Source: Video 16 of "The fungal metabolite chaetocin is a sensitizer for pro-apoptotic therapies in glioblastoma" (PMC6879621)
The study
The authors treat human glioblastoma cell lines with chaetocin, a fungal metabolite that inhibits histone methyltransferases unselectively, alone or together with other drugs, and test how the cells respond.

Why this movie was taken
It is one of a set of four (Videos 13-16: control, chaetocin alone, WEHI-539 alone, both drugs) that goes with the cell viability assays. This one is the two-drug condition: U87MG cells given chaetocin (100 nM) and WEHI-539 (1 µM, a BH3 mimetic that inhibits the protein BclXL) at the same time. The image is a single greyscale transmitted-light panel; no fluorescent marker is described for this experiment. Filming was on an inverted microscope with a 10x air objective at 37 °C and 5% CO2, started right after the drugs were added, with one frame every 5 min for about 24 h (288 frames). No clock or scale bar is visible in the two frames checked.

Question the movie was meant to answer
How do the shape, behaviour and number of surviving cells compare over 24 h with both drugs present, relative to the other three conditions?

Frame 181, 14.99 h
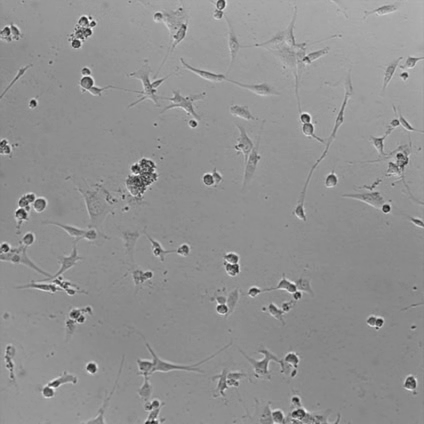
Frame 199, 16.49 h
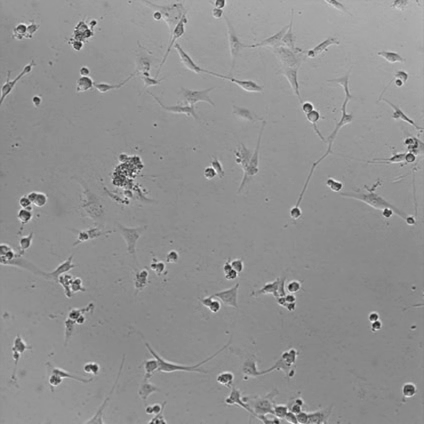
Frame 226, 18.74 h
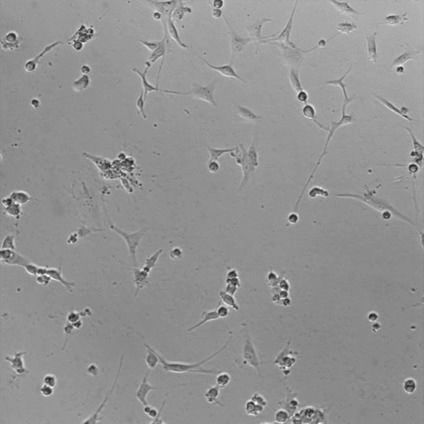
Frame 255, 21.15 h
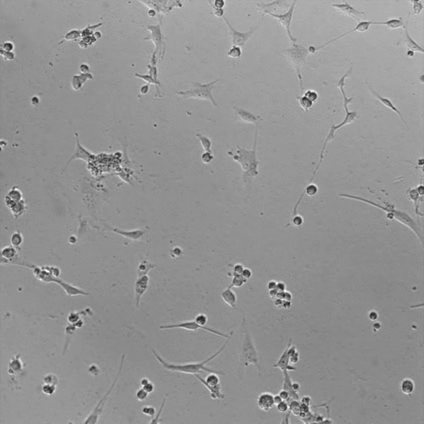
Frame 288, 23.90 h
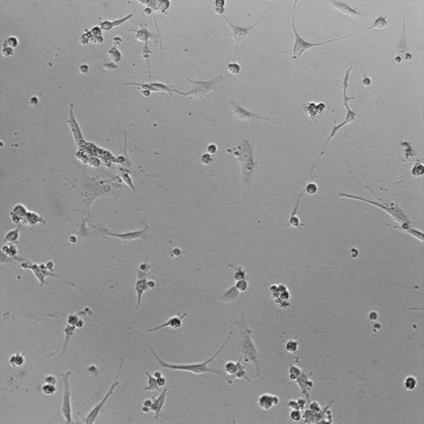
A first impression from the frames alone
A lump that looked dead for many hours becomes, or is replaced by, a granule-filled spindle. Seen: a compact, ragged, beaded mass stands at this site from about 3.4 h and is still ragged at 19.74 h. At 20.40 h a tapered spindle with granular contents lies there, and at 21.15 h it is a smooth oval with inclusions. Meanwhile the triangular cell has let go of its lower arm and the small spindle above has drawn close. Competing inferences: the neighbour crawled onto and engulfed the remnant; a living cell was hidden in the lump; or a badly contracted cell recovered. The first two would make corpse counts misleading, and the third would be unusually late recovery. The notes do not explain it.

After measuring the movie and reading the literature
Living cell inside a debris clump re-spreads
In a drug-treated brain-tumour culture, one clump that looks like dead-cell debris most likely contains a living neighbour that crawled in hours earlier, contracted, and later stretched out again with a dead-looking round body still attached.

No marker of life or death exists in this movie, and the one proxy tested, stillness, does not help: in its quiet phase the lump was among the 6 stillest of 32 dark objects, while some living spread cells are just as still. What follows rests on following shapes in 1 clump.

A ragged heap left of lower centre becomes a smooth spindle at 20.0-20.4 h. This is real and gradual: a faint tail shows from about 18.3 h and the lower tip extends about 19 px between 19.4 and 20.4 h. Frames are not repeated and drift is small.

The premise of one dead lump since 3.4 h is wrong. The place first holds debris and two moving cells. At 6.1-7.4 h a third cell, tethered to one at upper left, moves in and settles. The clump then has two parts, a dim granular body and a dark ball, told apart in 16 of 16 sampled frames from 12.4 to 16.2 h before they overlap. The granular body contracts, goes quiet, then spreads again.

The small spindle above, suspected of engulfing the heap, keeps its own ball and stays separate. The lump's ball seems to sink into the oval at 20.8-21.3 h, but a ball projects from its side afterwards, so lasting whole-corpse uptake is not supported; late identity is by eye because automatic tracks merge.

The best reading, about 78%, is a living migrant that contracted beside a probable corpse and re-spread. Seen are the arrival, the two parts and the spreading. Untested are the identity through 16-18 h, the death of the ball and the cause. Three other single, hand-picked events are similar: one more in this movie, one in chaetocin+ABT263 and one in WEHI-539 alone. Chaetocin alone was ambiguous, and two control sites showed none. These are too few for a rate or for drug dependence.

The paper does not mention it. It plots cell number falling to about 30% while its ATP assay gives about 80% of control. Hidden cells might add to that gap, but this was not counted, and assays, plating and normalisation differ. The nearest paper opened films living astrocytes gathering corpses (PMC3312890); only the move-in, contract and re-spread sequence of one treated tumour cell is left as new. Recovery from true apoptosis is possible but unneeded. A membrane label, nuclear marker and caspase reporter would decide.

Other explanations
1) Upper spindle crawled onto or engulfed the lump. Against: separate, with its own ball, in the frames viewed; its sheet touches the lump cell only late. About 4%.
2) The cell in the lump took up the ball for good. For: the ball loses contrast and looks internal at frames 250-256. Against: a ball projects at the side again at frames 258-288, although its identity there is by eye. About 5%; uptake of small debris cannot be judged.
3) Recovery of a cell that had truly begun to die (anastasis). For: ragged, compact and among the 6 stillest of 32 dark cores. Against: ordinary contraction is enough and no apoptosis marker exists. About 9%.
4) Another cell arrived late, for example along the arm of the triangular cell. Against: no body is seen moving down the arm; it detaches at frames 242-244 leaving a short spike. About 3%.
5) Focus, drift or splice artefact. Against: a check. About 1%.

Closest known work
Nearest: PMC3312890 (opened, passages): time-lapse of astrocytes that adhere to, gather and engulf free dead cells; a living astrocyte can appear covered in corpses. Same: a living glial-type cell that looks like a corpse heap. Differs: normal astrocytes after scratch injury, gathering corpses toward themselves, engulfment shown by electron microscopy. Left as new: only that one treated U87MG cell appears to move onto a clump, contract and re-spread.
PMC6695441 (opened, passages): 21 normal tissue lines engulf necrotic cells; cancer-cell engulfment long known. Differs: labelled endpoint, lasting uptake.
PMC5310529 (opened, passages): anastasis of liver cells after the inducer is washed out. Differs: no washout and no marker here.
PMC11119757 (opened, passages): glioblastoma phagocytosis review; passages read concern macrophages and microglia.
PMC9632905 and PMC10563152 (abstracts in search only): engulfment by senescent tumour cells; label-free detection of apoptotic bodies.

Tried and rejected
Shape change: first version discarded, windows misplaced; second compared different frames and window sizes; matched version shows the lump as still as the stillest objects and cannot tell living from dead, so it supports neither side. Tail measurement in a check failed (another cell in the noise window), repeated in a check. Automatic ball tracks merge at frame 248. An earlier statement of mine that the parts cannot be told apart from 13 to 18 h was too strong: they can to about 16.2 h. A lone cell in chaetocin+ABT263 balls up and does not recover. Two control sites showed no such event, but they are too few to show absence. Hidden cells were not counted per field, so any effect on the paper's counts is unmeasured.

